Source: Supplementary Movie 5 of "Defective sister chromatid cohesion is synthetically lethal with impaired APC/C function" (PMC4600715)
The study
The authors use siRNA in cultured human cells to test how weakened sister chromatid cohesion and reduced activity of the APC/C, the ubiquitin ligase that triggers anaphase, affect mitosis when applied singly or together.

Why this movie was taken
It is one of a set of examples of how single cells pass through mitosis after siRNA. The cells are human RPE1 cells expressing GFP-H2B, a histone label that shows the chromatin (bright on dark, single greyscale panel). A separate movie shows a DIC view. Filming began two days after transfection with control siRNA, siRNA against APC3 (an APC/C subunit), siRNA against ESCO2 (a cohesion factor), or both. The treatment of this cell is not stated with the file; it is probably the combined ESCO2 and APC3 depletion. The methods give one image every 3 min for up to 48 h; the printed clock runs from 00:00 to 10:58, most likely hours:minutes. No scale bar is visible in the supplied frames.

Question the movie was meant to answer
How do the chromosomes of this cell behave over time, and what becomes of the cell?

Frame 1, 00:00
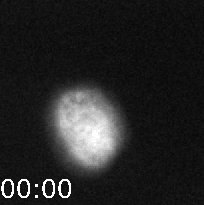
The cell has not yet entered mitosis: GFP-H2B, built into its nucleosomes, fills one smooth oval nucleus with finely mottled chromatin, and no separate chromosomes can be made out. The faint graininess could be ordinary interphase heterochromatin or the first condensation of prophase, and the blur of this image cannot separate the two. The cell is probably in late G2, since the clip seems cut to begin just before division.

By G2, each chromosome normally consists of two sister chromatids held together by cohesin rings, which ESCO2 helps lock in place by acetylating them during replication. After nuclear envelope breakdown, spindle microtubules pull sister kinetochores toward opposite poles, and cohesion resists that pull, creating the tension that stabilises attachment. Unattached kinetochores keep the spindle checkpoint on, restraining the APC/C. Once all are attached, the APC/C marks securin and cyclin B for destruction, separase cuts cohesin, and the sisters part.

If this cell lacks both ESCO2 and APC3, as is likely but not stated, its sisters are weakly tied and its anaphase trigger is slow. The test is whether cohesion outlasts the wait under spindle pull. H2B will report chromosome positions, but not spindle, cohesin or APC/C activity directly.

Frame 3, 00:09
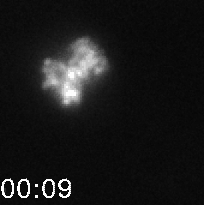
The cell has entered prometaphase: within nine minutes its smooth oval nucleus has given way to a smaller, lobed cluster of condensed chromosomes. Loss of the nuclear outline implies that the envelope has broken down, letting spindle microtubules reach the kinetochores. Condensin-driven compaction packs the H2B-labelled chromatin into dense clumps. Entry this fast means that the cell was at most minutes from prophase at 00:00. The faint mottling there still does not show that condensation had begun, because a nucleus in the study's normal example looks just as smooth about two minutes before its chromosomes become visible.

The chromosomes are not yet aligned. Some form a rough central band, while others project as lobes on either side, as expected when kinetochores are still being captured and chromosomes are moving toward the spindle equator. The cluster has also shifted by about 0.7 of a nuclear length. The transmitted-light movie of the same cell shows why: the flat, elongated cell is rounding up into a spindle shape and carrying its chromosomes along.

So far this looks like ordinary early prometaphase. Sister chromatids cannot be resolved, so the scatter does not yet show weakened cohesion.

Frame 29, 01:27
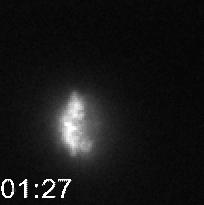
The cell has gathered its chromosomes into a metaphase plate but has not entered anaphase. The scattered clusters formed a ragged band by about 00:15, then a compact, narrow plate by 00:45 to 00:51, so most kinetochores have probably attached to both poles. The band turned through roughly 60 degrees as it formed, suggesting that the spindle rotated. Its shift in position was mostly that of the whole cell, which rounded up and moved, as transmitted light shows.

Both steps are slow. In the study's normal example the plate forms within about 10 to 15 minutes of envelope breakdown and anaphase begins at about 24 minutes; this plate took some 40 minutes, lasted at least 36 more, and the cell is still waiting after nearly 80. That fits a weakened APC/C destroying securin and cyclin B slowly, although a few poorly attached kinetochores could also keep the checkpoint on.

At 01:27 the plate is broader and curved, with a clump beside one end. This could be the first chromatin slipping out under sustained spindle pull, but a tilting plate would look similar. Most chromosomes remain together, so cohesion has not visibly failed on a large scale.

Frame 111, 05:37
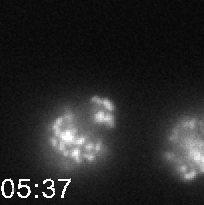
The cell has lost its metaphase plate and is still in mitosis more than five hours after envelope breakdown. Chromosomes began to leave about 100 minutes into mitosis: from 01:45 to 02:03 a small body lay off one face of the plate, at times joined to it by a thin strand, while most chromatin stayed in line. From 02:09 the plate opened into a broad, spoked disc, which could partly be a plate turned toward the viewer, but by 03:31 to 04:25 a main band had separate bodies lying off it. By 04:55 the mass had widened into parallel streaks, and now a large, clumpy crescent and a smaller cluster lie apart.

This slow, piecemeal escape favours cohesion fatigue: spindle pull probably prised weakly tied sisters apart while the APC/C stayed too inactive to trigger anaphase. RPE1 cells held in mitosis by a CENP-E inhibitor scattered after about 360 minutes, and scattered single chromatids recruited Mad1 again, as if the checkpoint had come back on (PMC3149067). The earlier scattering here would suit cohesion that was weak from the start, though the treatments differ.

Sisters are not resolved, so whole unaligned chromosomes or a grossly unequal anaphase remain possible, though neither group is decondensing. The clumpy chromatin nearby belongs to a rounded, apparently mitotic neighbour.

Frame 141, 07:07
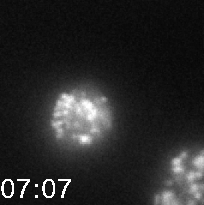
The cell is still arrested in mitosis nearly seven hours after envelope breakdown, and its chromosomes keep moving without regaining a plate. The smaller cluster linked up with the larger mass from 05:43 to 05:55, drew partly away again by 06:01 to 06:07, when two tiny H2B dots also lay off the main masses, and had rejoined by 06:13. From 06:37 the condensed clumps filled a rounded zone, some along its rim. This repeated return argues against the unequal anaphase I left open, because completed anaphase groups would normally stay apart and decondense.

The dots are small enough to be single chromosomes or chromatids, consistent with continued cohesion fatigue but not proof of it. Separated chromatids with one kinetochore each cannot hold a balanced position, so microtubules probably shuttle them between poles and equator, keeping the checkpoint active. The rounder arrangement could also be a spindle seen end-on: in other cells, spindles start to rotate after scattering, before extra poles appear (PMC3149067). The haze between clumps at 07:07 is probably out-of-focus chromatin; the cell stays round and smooth-edged in transmitted light, so neither mitotic exit nor death is evident.

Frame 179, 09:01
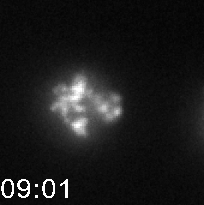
The cell remains in mitosis after nearly nine hours, its condensed chromosomes reshuffling through a rounded zone without forming a stable plate. By 08:19 many sit in a band along one side. The haze beside them resolves into clumps by 08:31, supporting my reading that such haze is out-of-focus chromatin, and the chromosomes then form two unequal groups. The groups lose their gap at 08:49 and 08:55, and by 09:01 several coarse lumps and a smaller group lie with gaps between them, still linked by chromatin.

This grouping and regrouping within minutes is probably the work of spindle microtubules on chromosomes or chromatids that cannot hold balanced attachments. The lumps at 09:01 are not evidence of mitotic slippage, in which chromosomes would swell and smooth into a nucleus and the cell would flatten, nor of apoptosis: the chromatin stays condensed and clumpy, and transmitted light shows a round, intact cell without blebs. Persistent condensation and rounding suggest that Cdk1 is still active and that cyclin B is not being destroyed fast enough for exit.

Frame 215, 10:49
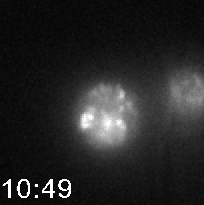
The cell's spindle has restored a plate-like order for most of an hour without anaphase, then lost it. From about 09:19 chromosomes drew into a central band with arcs of small bodies on both sides, and by 09:55 the band was narrow, with small groups far out toward opposite sides of the rounded cell. The order held until 10:07. That layout implies a working bipolar spindle and fits cohesion fatigue: some chromosomes or chromatids sit near the poles while others stay at the equator, perhaps as intact pairs or single chromatids attached to both poles. In other scattered cells cohesion is likewise lost from some sister pairs but not all (PMC3149067).

The band bent by 10:13 and broke up by 10:25, and at 10:31 separate condensed bodies filled a rounded zone with no outlying groups. The spindle may have turned end-on or collapsed. At 10:43 and 10:49 diffuse H2B surrounds a few denser lumps. This is most likely chromatin out of focus, as the cell or its spindle turns in depth, rather than chromatin breakdown: transmitted light shows the cell round and smooth-edged, without the blebbing expected in apoptosis or the flattening expected after slippage. The cell is still arrested after more than ten hours.

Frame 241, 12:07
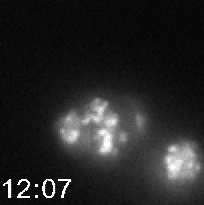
The cell is still arrested in mitosis, almost twelve hours after envelope breakdown. Its chromosomes were sharply resolved again by 10:55 to 11:01, so the earlier haze was mostly defocus.

The spindle has kept redistributing chromosomes. They spread into an irregular mass by 11:19, and by 11:31 a main band had a separate cluster on one side and small pieces on the other. The groups drew closer by 11:55, then at 12:07 clumps formed a rough central band, with a large cluster on one side and a small piece far out on the other. As at 09:55, this suggests a working bipolar spindle with chromosomes or single chromatids near its poles, consistent with cohesion fatigue.

Persistent condensation implies that Cdk1 remains active, probably because cyclin B is barely being destroyed. The neighbour's condensed, ring-like chromatin at 11:43 and 11:55, in a cell that is also rounded, suggests that it is in mitosis too, possibly with its spindle seen end-on.

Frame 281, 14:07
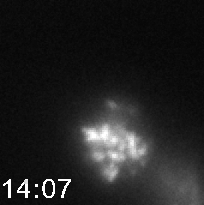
The cell remains arrested about 14 hours after envelope breakdown, and its spindle still gathers and scatters the chromosomes without completing a division. The central band broke into two clumps by 12:31, leaving three compact clusters and a small outlying group at 12:43. These merged by 13:07 and formed a three-armed mass at 13:31, but twelve minutes later a thick bar stood apart from smaller groups on both sides. By 14:07 most chromatin had regathered into an irregular mass.

Such fast, reversible regrouping needs active microtubules and motors, and fits chromatids repeatedly losing and regaining attachments after cohesion fatigue. The three-armed shape hints at an extra spindle pole, since long arrest can split poles in other cells; the bar's return and the small piece now lying off a different side could instead reflect a turning bipolar spindle.

The clumps stay condensed, with neither re-forming nuclei nor apoptotic balls. The neighbour's fate cannot be read because it has left focus and partly left view.

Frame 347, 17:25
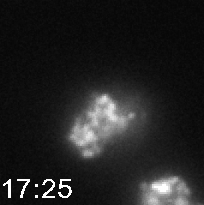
The cell remains arrested more than 17 hours after envelope breakdown, and its chromosomes have lined up briefly, scattered more completely than before, then regathered. At 14:19 they formed a distinct bar with a small body on one side and a cluster on the other, and at 15:01 a thick band again had groups on both sides. This is the same layout as at 09:55 and 12:07, implying that a bipolar spindle still works and that some chromosomes can still attach to both poles. By 15:13 an arc of chromatin lay well apart from a wedge-shaped main mass, and at 15:43 the H2B signal had resolved into many short, rounded bodies spread through a circular zone, with no plate.

Those bodies probably reflect continued condensin-driven compaction. Their separation fits cohesion fatigue, although single chromatids cannot be told from compact whole chromosomes. The round layout could be a spindle seen end-on or one that briefly lost its organisation.

The bodies joined an irregular, multi-armed mass by 16:19 and, after another uneven spread, a broad elongated one by 17:25, still clumpy, with one small piece projecting. Such regathering suggests that spindle forces still act. The neighbour, back in view with clumped chromatin in a rounded cell, also appears mitotic.

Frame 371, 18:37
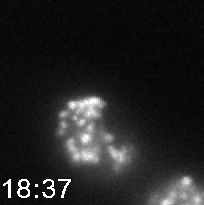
The cell is still arrested after more than 18 hours, with its chromosomes strongly condensed: by 17:49 they had resolved into many short, rounded bodies across an oval zone, much like those at 15:43.

The spindle apparently still moves them. A compact cluster lay off the main mass at 17:37 and 17:43, and at 17:55 a short bar crossed the middle of the cell with small bodies on both sides, recalling the earlier bars with outliers. That order was brief: by 18:01 to 18:07 the chromatin formed an irregular mass with a fainter group to one side. At 18:25 it curved around a clearer centre, and by 18:37 two dense groups lay at opposite ends of scattered small bodies, with a third cluster apart.

Three groups could mean extra spindle poles, which in other cells appear one to six hours after scattering (PMC3149067), but a tilted bipolar spindle could look similar. The repeated scattering still fits cohesion fatigue, with unpaired chromatids probably unable to hold stable attachments and so keeping the checkpoint on. The neighbour's clumped chromatin also keeps rearranging inside a rounded cell, so it too is probably still in mitosis.

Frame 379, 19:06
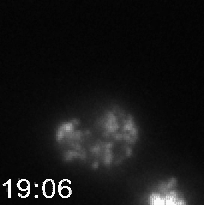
The cell is still in mitosis after about 19 hours, and its scattered chromosomes keep being redistributed in three dimensions. The third cluster dropped out of focus by 18:43 and was barely visible by 18:54, while the other condensed bodies filled an oval and then gathered mostly at one end. By 19:00 chromatin extended from that cluster in an arc toward a hazy group on the far side, and by 19:06 irregular clumps spanned a zone nearly twice as wide as the oval. The cluster's disappearance was therefore probably a change in depth, as the rounded cell or its spindle turned, and some earlier regroupings may partly reflect such turning.

The wide spread with no plate still fits cohesion fatigue. The dimmer H2B probably does not mean histone loss, because the background darkened in step, as image rescaling to the brighter neighbour would produce. That neighbour is dying out of mitosis: its clumped chromatin has become intensely bright and compact, and transmitted light shows its rounded body breaking into blebs between 18:54 and 19:06, as in apoptosis. The cell we are following, pressed against it, stays round and smooth.

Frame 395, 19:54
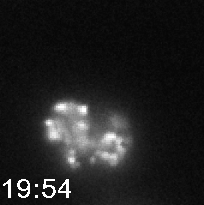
The cell is still arrested nearly 20 hours after envelope breakdown, and its chromosomes now gather into open, ring-like groups rather than a plate. At 19:24 many small condensed bodies were strewn along an elongated zone, with a tight cluster near one end. By 19:36 much of the chromatin in focus ringed a clearer centre; it refilled into a crowded mass by 19:48, and at 19:54 two groups lie apart, the smaller one curved around a gap. Such rings could be chromatids arranged around separate spindle poles, as expected if unpaired chromatids attach to only one pole, but poles are unlabelled and a tilted spindle could look similar.

The haze between the lumps is probably chromatin above or below focus. The cell itself is alive: it keeps its round, smooth outline in transmitted light, apart from a few small vesicles at its edge that could be its own or debris. The neighbour shows the contrast. Its chromatin rounded into a dense ball inside a fully blebbed body, so it has died by apoptosis in mitosis. H2B in our cell brightened once that neighbour left view, supporting display rescaling.

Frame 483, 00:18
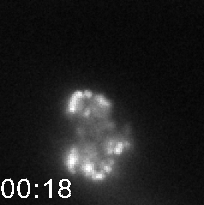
The cell is still arrested more than 24 hours after envelope breakdown; the printed clock has wrapped past 24 hours, so 00:18 means 24:18. Its chromosomes remain condensed and have passed through several arrangements without a plate. By 21:24 they had resolved into many separate bodies across a wide oval, some along its rim. These drew into a smaller mass with a thick arc along one side by 22:06, then loosened and re-formed a rounded zone by 23:36. Such regathering suggests that microtubules and motors still act, and lasting condensation that Cdk1 stays active.

By 00:18 the chromosomes form two unequal groups, brightest along their outer edges, with only dim chromatin between. Unpaired chromatids drawn around and behind two poles could produce this, as expected after cohesion fatigue. A late, disordered attempt at exit is also possible, but neither group has decondensed, no furrow is seen in transmitted light, and similar separations earlier reversed.

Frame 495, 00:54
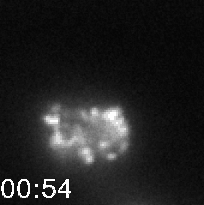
The cell is still arrested at about 24:54, and the separation at 00:18 was not an exit from mitosis. The two groups closed into a three-lobed arrangement within six minutes and a rounded zone of separate condensed bodies by 00:30. Completed anaphase groups would not normally mix again so quickly, so spindle forces probably still move unpaired chromatids or chromosomes.

By 00:42 most bodies lined the rim of an oval, with one bright body and a diffuse H2B signal inside. Microtubules filling the middle could push chromosome arms outward and leave them on the spindle surface, or the chromosomes may form a shell whose upper and lower faces give the central haze. Chromatin lining the rim could also suggest a re-forming nucleus or early apoptosis, but the layout had loosened by 00:54 into a dense curved group and an irregular, less crowded one. Discrete, mobile clumps still favour mitosis with Cdk1 active, and no plate returned.

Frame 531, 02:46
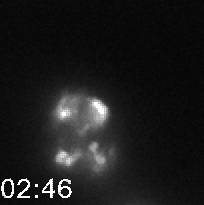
The cell is still arrested at about 26:46, and its chromosomes have passed through another round of separation, mixing and regrouping. Two curved groups lay apart at 01:16, but merged into a rounded zone of separate condensed bodies by 01:34 and a crowded mesh by 01:52. At 02:10 chromatin again lined the rim of an oval, now elongated at a steep angle to the earlier two-group axis, so the spindle or the whole cell has probably turned. That rim broke up by 02:28, as the one at 00:42 did, which argues against a re-forming nucleus.

By 02:40 the chromatin had parted into two groups, and at 02:46 it lies in about four unequal clusters, with dim H2B signal between the larger two. Unpaired chromatids gathering around several poles, split during the long arrest, could produce this, although poles are unlabelled and a tilted bipolar spindle remains possible. The larger clusters look smoother, but this need not mean slippage or apoptotic compaction: transmitted light still shows a single rounded cell that is neither flattening nor blebbing extensively.

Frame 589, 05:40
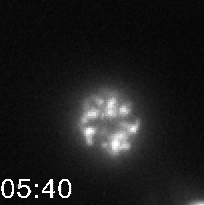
The cell is still arrested at about 29:40, with its chromosomes condensed and mobile. The four clusters opened out within half an hour into many separate bodies by 03:16, and by 03:40 small bodies lay scattered on one side, opposite a short bar. At 04:40 a thicker diagonal band had small bodies around it, faintly recalling the earlier bars with outliers, but it was less distinct than those and had broken into clumps by about 04:52. At 05:40 clumps surround a clearer centre in a compact, rounded zone.

Such weak, brief order fits cohesion fatigue, with mostly unpaired chromatids unable to hold balanced attachments, although a turning spindle could also make a band appear and vanish. No clear plate-like bar has returned in this interval, so fewer paired sisters may now remain to form one; this is a guess.

The dimming between about 03:40 and 04:28 coincides with an intensely bright, rounded chromatin mass nearby, and the background darkens in step, so display rescaling is likelier than histone loss. In transmitted light that mass lies in a shrunken, granular cell remnant, probably the neighbour that died earlier, while the cell we are following stays round.

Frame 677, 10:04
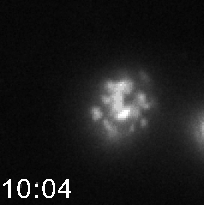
The cell is still arrested at about 34:04, and its condensed chromosomes keep changing arrangement without regaining a plate. The ring at 05:40 gave way to a ragged band by 06:28, then scattered clumps by 07:04. From 07:28 to 07:46 they parted toward opposite ends of an elongated zone and then gathered mostly at one end, and by 07:52 to 07:58 lined the rim of a rounded zone. Around 09:28 to 09:34 a string of small bodies reached out from the main mass toward one side of the cell, as if drawn along microtubules, and then drew back.

By 10:04 a thick central clump, roughly bar-shaped, has small bodies around it. Some chromosomes, perhaps surviving sister pairs, may still attach to both poles, but this layout is indistinct and a chance view of a turning cluster could look similar.

Diffuse H2B between the bodies, as at 08:46 to 09:16, is probably chromatin out of focus, because discrete clumps return and the cell stays round and smooth-edged in transmitted light. The cell shows neither nuclear re-formation nor apoptosis, so Cdk1 probably remains active.

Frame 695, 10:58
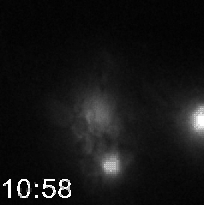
The cell has died in mitosis by what looks like apoptosis, a little over 34 hours after envelope breakdown. After the long, reversible reshuffling, the end was fast. At 10:10 (34:10) the cell was still round and smooth in transmitted light; at 10:16 its surface began to bleb and much of the chromatin packed into one dense mass with rounded bodies around it. By 10:28 the chromatin had contracted into a tight rosette covering about 40 per cent less area than at 10:04, while blebs surrounded the whole cell, so the spindle had probably failed. At 10:40 only a dense clump with streaky H2B haze remained, and the cell body was shrunken and irregular.

By 10:52 the body had collapsed into fragments with faint, vesicle-like H2B, and at 10:58 a dense chromatin ball lies among the lumpy debris. Caspases probably drove this, perhaps after gradual Mcl-1 loss, though neither is labelled. Part of the dimming is probably display rescaling to a bright chromatin mass nearby, which lies in the remains of another cell.

No completed anaphase or nuclear re-formation was seen. The sequence fits cohesion fatigue sustaining the arrest until death, although separated sisters were never resolved.

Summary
Cohesin holds sister chromatids together against spindle pull until the APC/C triggers anaphase by marking securin and cyclin B for destruction. This cell's smooth nucleus became condensed chromosomes by 00:09, and a compact metaphase plate formed by 00:51, about 40 minutes after envelope breakdown against 10 to 15 in the study's normal example. Anaphase, which began at about 24 minutes in that example, did not follow. A first piece of chromatin left the plate at 01:45, and by 03:31 to 04:25 several bodies lay off it. For the next 30 hours the condensed chromosomes scattered, clustered and regathered, implying that microtubules still moved them and that Cdk1 probably stayed active. Bars with outlying bodies alternated with rings and irregular groups, while the cell stayed round in transmitted light.

The likely cause is cohesion fatigue: spindle pull parts weakly tied sisters during a slow wait for anaphase, and the single chromatids, unable to keep balanced attachments, keep the checkpoint restraining the APC/C. In other cells scattered chromatids do regain the checkpoint protein Mad1, and inhibiting the checkpoint lets scattered cells exit mitosis (PMC3149067). The clock wrapped after 24 hours. From 34:16 (printed 10:16) the cell blebbed and its chromatin collapsed, and by 34:52 to 34:58 only debris and a dense chromatin ball remained, as expected for apoptosis.

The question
The movie answers the question for this one cell. The chromosomes align (00:51), begin to leave the plate (01:45), stay scattered and mobile without lasting realignment (09:01, 17:25, 24:54), and never complete anaphase or re-form a nucleus. The cell then dies in mitosis after a little over 34 hours; chromatin collapse in H2B and blebbing in the matching transmitted-light movie agree on the time, although caspase activity was not labelled.

The cause is not settled. The sequence fits combined loss of ESCO2 and APC3, but the treatment is not confirmed, sister chromatids were never resolved, and neither checkpoint nor APC/C activity was labelled. One cell also cannot separate the two depletions' effects.

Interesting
A bar flanked by small bodies recurred: it lasted from about 09:19 to 10:07, and returned more briefly near 12:07 to 12:25, 14:19, 15:01 and 17:55. After about 18 hours only indistinct versions appeared (28:40, 34:04). Some sister pairs may have kept their cohesion at first and lost it gradually, or single chromatids may have attached to both poles. I am fairly confident of the early bars, less of their decline, and not of the cause. Live centromere and spindle labels, plus chromosome spreads at different times in arrest, could distinguish these.

Chromosomes lined the rim of an oval at 24:42, 26:10 and 31:52. Microtubules may push arms outward, or chromatids may gather around extra poles, which other scattered cells develop within hours (PMC3149067). Confidence is low because a projected shell looks similar. Three-dimensional imaging with centrosome and tubulin markers would test this, as would depleting the chromokinesin Kid.

The cell stayed condensed for over 34 hours without slipping out of mitosis, while a neighbour blebbed and died at about 19:00. Low APC/C activity may preserve both cyclin B, preventing exit, and the survival protein Mcl-1, delaying death: APC3 knockdown stabilises both in arrested cells, and RPE1 cells lacking other APC/C subunits can stay arrested for around 40 hours (PMC6120658). Whether this applies here is speculative. Cyclin B1, Mcl-1 and caspase reporters, caspase inhibition and Mcl-1 manipulation across many cells could test it.

